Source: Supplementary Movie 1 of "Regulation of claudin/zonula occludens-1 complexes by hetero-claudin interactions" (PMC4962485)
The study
The authors isolate alveolar epithelial cells from rats fed alcohol or a control diet, culture them as a layer resembling type I cells, and ask how claudins and the scaffold protein ZO-1 are organised at tight junctions and how this relates to barrier function.

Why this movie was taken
It is live imaging of claudin at cell borders, in particular of "tight-junction spikes", claudin-containing structures perpendicular to the cell-cell interface. Cells from alcohol-fed rats, on collagen-coated glass, were transduced with adenovirus encoding YFP-claudin-5 (YFP at the N terminus) and imaged about 48 h later at 37 °C by laser scanning confocal microscopy (40x oil lens). There is one panel; white is YFP-claudin-5, the only label. The arrow marks a labelled vesicle. Frames are 30 s apart; the recording was made over 20 min, but the printed clock in this file runs from 0 to 660 s. Scale bar 5 µm.

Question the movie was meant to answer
How do the YFP-claudin-5-labelled spikes and vesicles behave over time, and what relation, if any, do they have to each other?

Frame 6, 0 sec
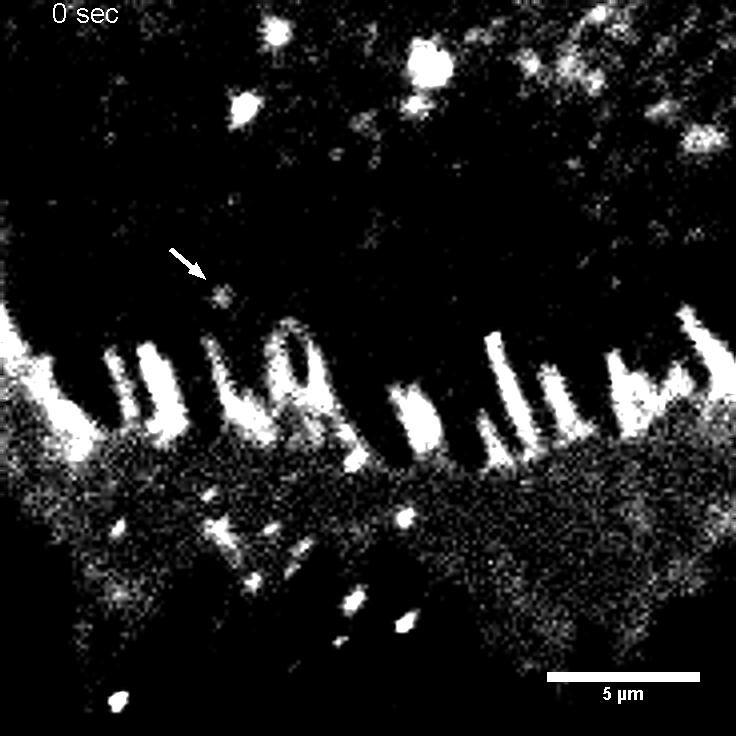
Alveolar epithelial cells seal the airspace with tight junctions, where claudins span the membranes of two neighbours, pair across the gap, and bind the scaffold ZO-1 through their C-terminal tails, which link them to actin. Claudins normally turn over by endocytosis and vesicle delivery while the seal persists. Here the cells come from alcohol-fed rats, and the experiment asks whether junctional spikes exchange YFP-claudin-5 with vesicles.

At the start, the junction is already heavily remodelled: instead of one smooth line, claudin-5 is concentrated in a row of spikes about 2–4 µm long, nearly all projecting from the interface toward the same cell. That shared polarity suggests an organised pull or cytoskeletal template, probably actin, though actin is unlabelled. One pair of spikes joins at the tip into a hollow loop, possibly a membrane fold. Diffuse claudin-5 lies on the other side of the interface, probably in that cell's membrane, and both sides contain bright puncta consistent with vesicles.

The arrowed vesicle, faint and under 1 µm across, sits about 1.4 µm beyond a slender spike's tip. It could have budded from a spike, be arriving to fuse, or be passing by; one frame cannot tell. Overexpression may also enlarge these pools.

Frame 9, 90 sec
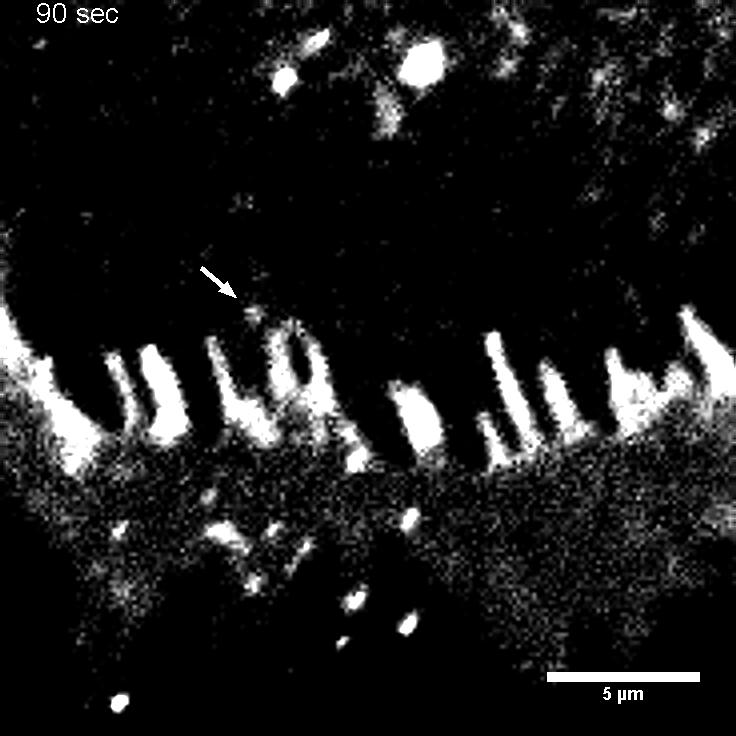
The arrowed vesicle is moving through the cell that the spikes point into, and its path now brings it toward the looped pair of spikes rather than away from the junction. Over 90 s it passes beyond the slender spike's tip, travelling about 1.2 µm net and ending roughly 0.7 µm from the loop's rim. It advances in steps: a move of about 0.8 µm, a near-stall, then another approach. Stop-and-go travel fits intermittent motor transport or tethering to cortical actin, but a confined random walk sampled every 30 s could look similar. The approach favours delivery or passage over a vesicle just leaving the slender spike, though no contact or fusion has occurred.

The spikes themselves hold their length, position and spacing, so they behave as anchored structures. Two bright claudin-5 bodies deeper in the same cell also shift by about 1.3–1.6 µm, while the largest body there moves only about 0.3 µm and puncta in the neighbour barely move. Mobility therefore differs among bodies within one cell as well as between the two cells, as it would if some are carried and others are tethered or too large to move far.

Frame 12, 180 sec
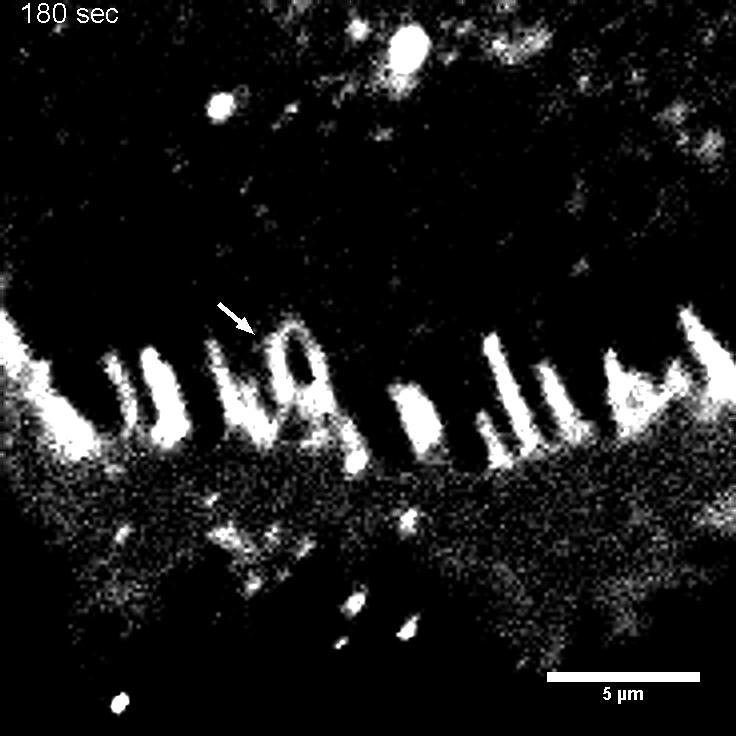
The arrowed vesicle now reaches the looped spike pair and appears to merge with it, which strengthens the delivery reading over budding. It closes most of the remaining gap by 120 s, spreads into a diffuse patch along the loop's near shoulder at 150 s, and can no longer be resolved as a separate body at 180 s, when the loop's outline there is smooth. A compact punctum that spreads on contact and then vanishes is what docking and fusion would give, with YFP-claudin-5 probably diffusing into the spike membrane.

As the shoulder patch disappears, between 150 and 180 s, a claudin-5-rich mound rises from the junction in the notch between the slender spike and the loop, where the signal increases several-fold. The vesicle's claudin could have moved down there, or the mound could be a separate membrane fold or vesicle; 30 s sampling shows no transfer. The vesicle could also have slipped above or below the spike or left the focal plane, and the spike is too bright to show whether it gained such a small load.

The loop persists and the spikes keep their length and spacing, so this is local remodelling beside the spikes and not a reshaping of the row. Deeper in the same cell, a bright claudin-5 body travels about 2 µm, so this pool remains mobile while the spikes stay anchored.

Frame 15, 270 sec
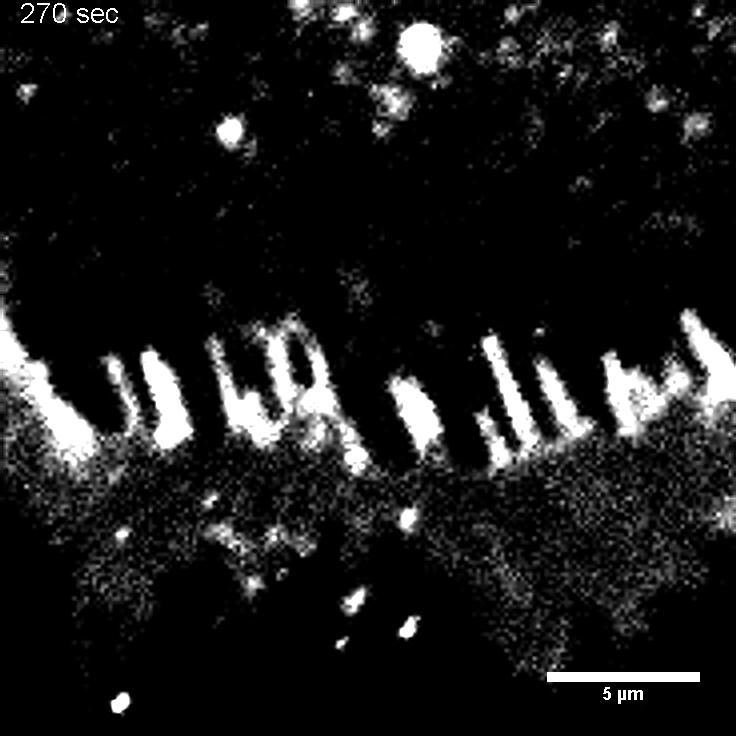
The looped spike now carries a new claudin-5-rich bump on the same shoulder where the arrowed vesicle disappeared, so this site still appears to be exchanging membrane. After a relatively smooth outline at 210 s, faint signal gathers there by 240 s, and by 270 s a patch roughly 0.5 µm across projects sideways, still joined to the spike. It could be a bud forming from the spike membrane, a second vesicle docking, or the original vesicle drifting back into focus; the last possibility weakens my earlier fusion reading, since that vesicle may never have merged. No vesicle has separated, so budding remains a guess.

The mound in the notch between the slender spike and the loop persists but keeps changing shape: it is compact at 210 s, diffuse and leaning against the slender spike at 240 s, and a rounded knob at 270 s. Claudin-5 membrane is therefore being remodelled at the base of the spikes too, by folding or by vesicles that I cannot distinguish here.

A faint, diffuse claudin-5 patch also appears beyond the slender spike, and another farther from the loop, possibly other vesicles entering the focal plane. A bright body deeper in the same cell hovers, then moves about 1 µm toward the junction in the last 30 s, as intermittent transport would produce. The spikes stay anchored, so any exchange occurs locally without visibly reorganising the junction.

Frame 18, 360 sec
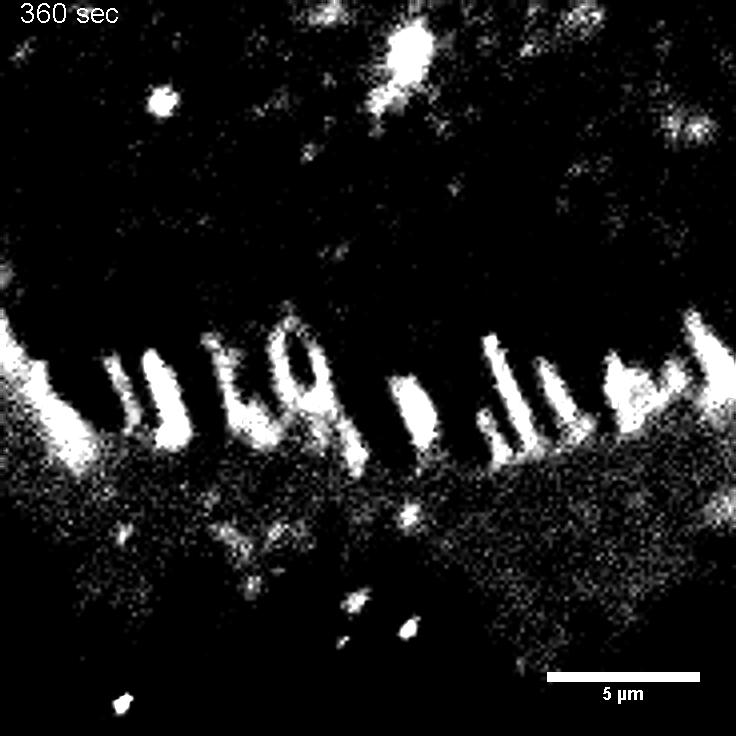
The shoulder bump on the looped spike has dispersed without a vesicle visibly leaving, so the exchange I suspected there remains unproven. Its claudin-5 is diffuse at 300 s, and by 330 s the loop has a smooth outline again. Absorption into the spike membrane would do this, as would a vesicle docking briefly and then leaving the focal plane; budding gains no support.

The slender spike next to it now gains claudin-5: a faint patch appears along the side facing the loop at 330 s, and by 360 s there is a shoulder near its tip. Over the same minute the mound in the notch below subsides to its level before 180 s. Claudin-5 may therefore have shifted from the base of the notch up along the slender spike, as a moving fold or vesicle would carry it. A vesicle docking from elsewhere, material lost from the loop, or a bud beginning would also fit, and I see no transfer directly.

Deeper in the same cell, the bright body ends its approach to the junction, jumping about 1.7 µm in 30 s, mostly along the junction and partly away from it, and then slowing. Such changes of direction fit intermittent or bidirectional motor transport. The largest body now touches a neighbouring claudin-5 cluster, possibly fusing, tubulating or just overlapping. Spikes stay anchored throughout.

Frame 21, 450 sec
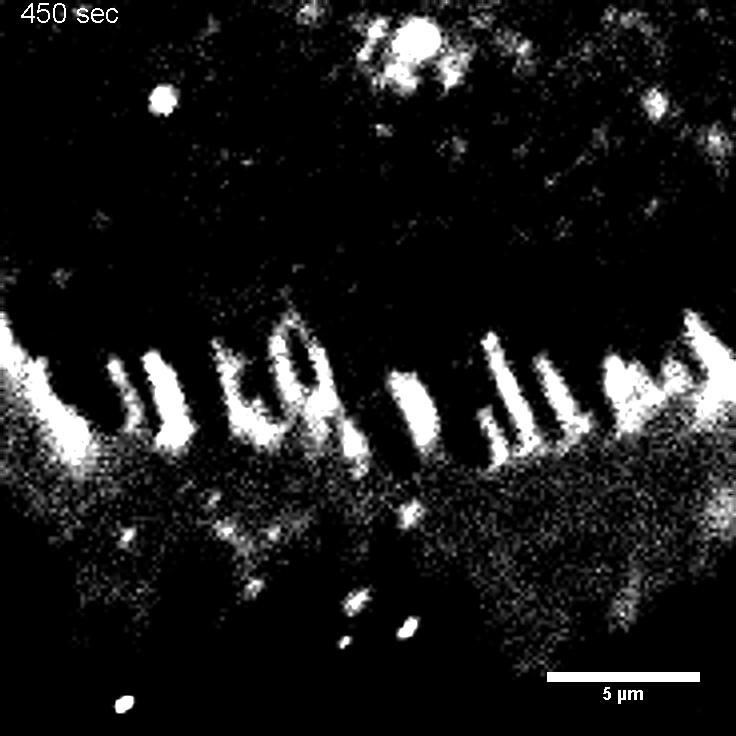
The slender spike now gives the clearest candidate for claudin-5 leaving a junctional spike, but it may be a brief release and recapture. Its shoulder is gone by 390 s, when the spike is thin and a separate patch about 0.5 µm across lies between it and the looped spike. By 420 s the patch has vanished and the slender spike's tip is thick and bright; at 450 s a shoulder faces the loop again. A vesicle budding and refusing would explain this order, as would a tethered vesicle swinging beside the spike, a flexing membrane fold, or different vesicles crossing the focal plane. Net export is not shown.

Deeper in that cell, the largest claudin-5 body rounds up and several smaller clusters surround it, suggesting endosome-like fission or vesicles gathering. Another pair separates from about 1 to 2.4 µm apart. The round bright body makes only a half-micron excursion and returns, so it is probably tethered now. The other spikes stay anchored.

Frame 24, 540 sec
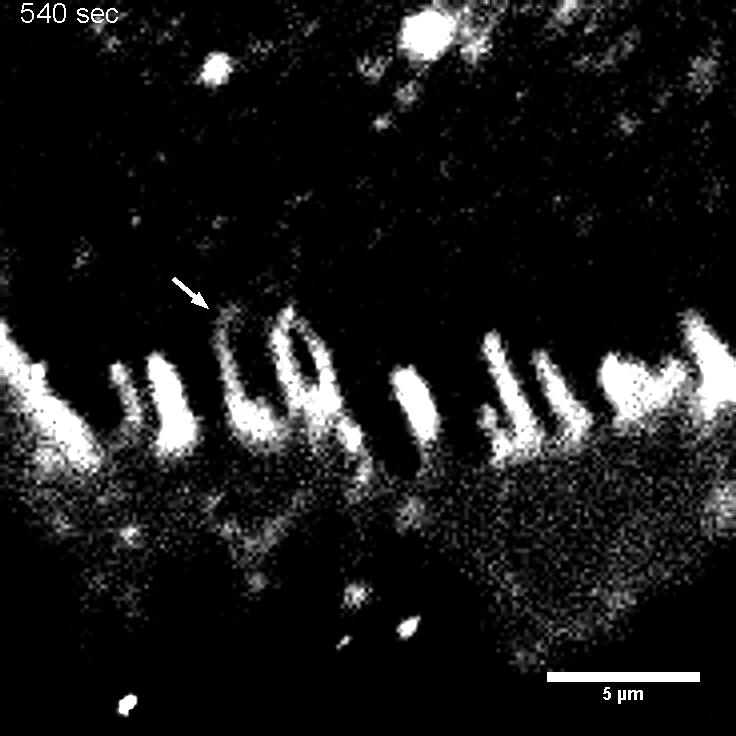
The slender spike now changes shape: its claudin-5-rich tip swells, then is drawn out toward the cell interior, as an early step in budding would look. The shoulder seen at 450 s becomes a bulbous tip at 480–510 s. Within the last 30 s the spike lengthens by nearly 1 µm into a thinner, dimmer stalk with a hooked end leaning toward the looped spike. The stalk loses about a quarter of its signal while neighbouring spikes keep theirs, which fits existing claudin-5 being spread along a membrane tubule, perhaps pulled by a motor or pushed by actin, neither of which is labelled.

One caution bears on this reading: in the same 30 s spike edges soften and several puncta in the neighbour fade, so the optical plane probably shifted, and part of the hooked end may have come into view instead of growing. A faint patch lay just beyond the tip at 510 s, so a vesicle joining or overlapping the spike could also explain it. The end is still attached, so no vesicle has been released.

Deeper in the same cell, the round body I called tethered moves about 1.4 µm away from the junction in 30 s, then sideways, so any tethering was brief. The clusters around the largest body thin out. The other spikes remain in place.

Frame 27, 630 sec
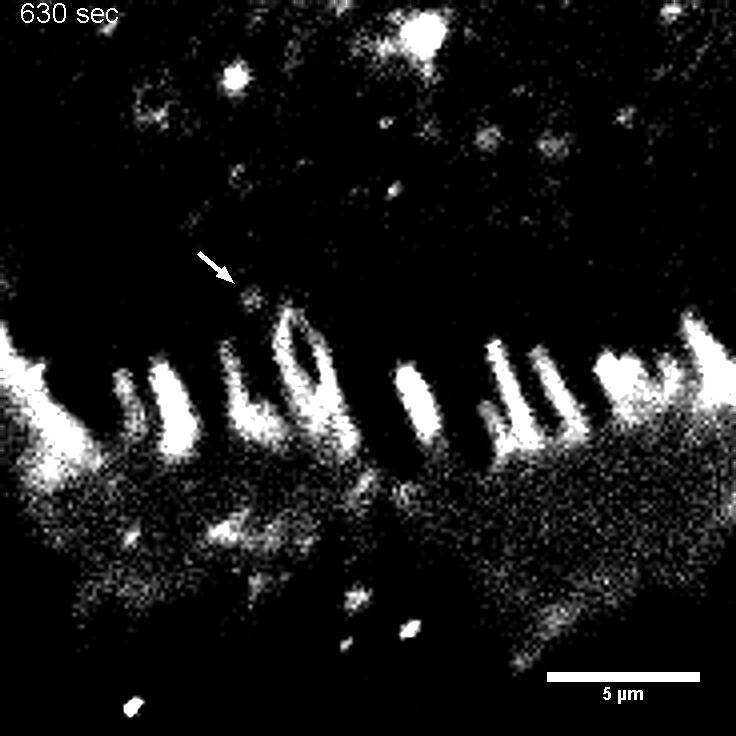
The slender spike now appears to release a claudin-5 vesicle, the strongest evidence so far that spikes can be a source of vesicles. Its drawn-out end is still attached at 570 s. By 600 s the stalk has broken: the spike ends about 1.1 µm shorter, near its earlier length, and a separate body about 0.7 µm across lies about 0.5 µm beyond where the hooked end was. The other spikes are no less sharp at 600 s than at 570 s, so a change of focus like that at 540 s does not readily explain the break. Stretching, a gap and recoil in that order fit scission of a membrane tubule, though a connection too thin or out of focus to see remains possible, as does a vesicle that only overlapped the tip.

What cuts the membrane is not labelled. Dynamin is one candidate, but in kidney epithelial cells dynasore, a dynamin inhibitor, did not significantly reduce uptake of claudin-5 into vesicles from neighbouring cells, whereas blocking clathrin or caveolar routes did [PMC5557494]. The body looks faintly hollow at 600 s, as claudin-5 in a limiting membrane would, but the signal is too weak to rely on.

By 630 s the vesicle has moved about 0.7 µm toward the looped spike, without touching it. Movement toward the loop therefore does not by itself distinguish delivery from recent budding. The other spikes stay in place, so release appears local. In the neighbour, a claudin-5 patch brightens and broadens below this pair of spikes, through clustering or a change of focal plane.

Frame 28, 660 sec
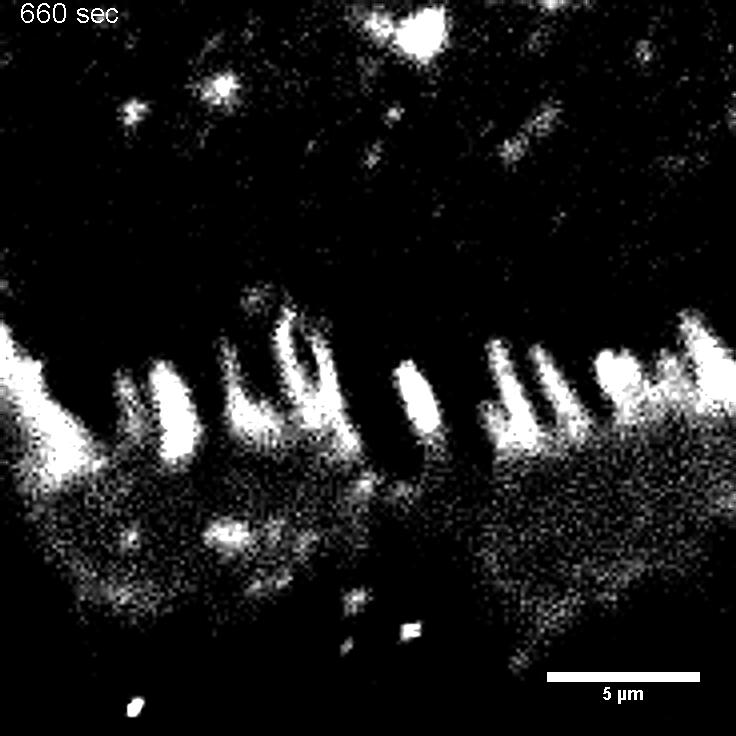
The vesicle apparently released by the slender spike now almost stalls beside the looped spike's tip, so the movie ends with its fate open. In 30 s its centre shifts only about 0.2 µm, while its claudin-5 spreads over a wider area, from about 0.8 to 0.95 µm across, without losing total signal. It could be docking, flattening, changing shape or moving through the focal plane; a narrow gap remains, so I cannot call this fusion. The slender spike keeps its shortened length but is dimmer. The loop's rim fades at its tip, and spike edges soften again across the row, so another small shift of focus or tilt is likely.

Deeper in that cell, two separate patches give way to a linked, elongated structure, possibly vesicles meeting or a tubule, while the round body moves about 0.6 µm. In the neighbour, the claudin-5 patch below the slender spike becomes a body over 1 µm across, so that cell's claudin-5 pool is not static either, unless this body has only come into focus.

Overall, the spikes persist for 11 min beside mobile vesicles, creeping slowly: one slender spike's tip recedes by almost 1 µm while two others advance by about 0.6–0.8 µm. One release is well supported, delivery remains unproven, and neither visibly reorganises the junction. Barrier function was not measured here, so a link between this exchange and leakiness remains a guess.

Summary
Alveolar epithelial cells seal the airspace with claudins that pair between neighbours and, through ZO-1, connect to actin. Claudin turnover by vesicle traffic can proceed while the junction persists. In these cells, YFP-claudin-5 is concentrated in spikes projecting from the interface toward one cell. The spikes persist for 11 min, as anchored structures would, but creep slowly: some tips advance or recede by 0.6–1 µm in that time.

Vesicles near them are far more mobile. From 0 to 120 s, one moves in steps from beyond a slender spike to a neighbouring looped spike; its claudin-5 spreads there at 150 s and is unresolved by 180 s, consistent with fusion or loss of focus. As it vanishes, a claudin-5 mound rises in the notch between the two spikes and subsides by 360 s, while bumps come and go on both spikes (270–450 s). The slender spike's tip swells at 480–510 s, stretches by 540 s and separates by 600 s, leaving a shorter spike and a vesicle. That vesicle approaches the loop but has not clearly joined it at 660 s. Membrane scission would explain the release; its machinery is unlabelled.

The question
The movie answers this partly. Spikes are persistent and nearly stationary, whereas vesicles move, pause and change shape beside them. Spikes appear able to give rise to vesicles: the slender spike stretches at 540 s, remains connected at 570 s and has released its end by 600 s, with the vesicle displaced at 630 s. The stretch coincides with a probable focus shift, but the break does not, and only this spike loses signal. Spikes may also receive vesicles: frames from 0 to 180 s show an approach to the loop and apparent merging, but fusion is not proven. Two-way exchange is therefore plausible, with budding better supported. In the companion movie of YFP-claudin-18, also in cells from alcohol-fed rats, bright vesicles touch, join and separate from a claudin-rich junctional structure, so such contacts are not peculiar to claudin-5. These are single events in one optical plane, sampled every 30 s with overexpressed claudin-5 and no control cells, so frequency, net flux and any alcohol effect remain unknown.

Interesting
1. The spikes nearly all point into one cell. They may contain both neighbours' membranes, so the released vesicle could carry paired claudins. In kidney epithelial cells, claudin-5 is taken up with the neighbour's membrane in double-membrane vesicles of 0.4–0.9 µm, with no significant effect of a dynamin inhibitor [PMC5557494]; the vesicle here is about 0.7 µm. Polarity is clear; double membrane is a guess. Mixing cells expressing claudin-5 in two colours, with electron microscopy, would test it.

2. Two vesicles approach the looped spike, one apparently released by its neighbour, and claudin-5 comes and goes in the notch between these spikes. The loop could be a membrane fold that captures vesicles, passing claudin-5 between spikes. Confidence is low with two events. Photoconverting one spike's claudin-5 and tracking it in fast 3D would test transfer.

3. Bright claudin-5 bodies in the cell the spikes point into reverse, cluster and separate, although the largest drifts only slowly, while most puncta in the neighbour move little. They may be endosomes beside a tethered or basal pool. The mobility difference is moderately certain; identity is not. Rab5, Rab11 and LAMP1 markers, plus nocodazole to depolymerise microtubules, would help.

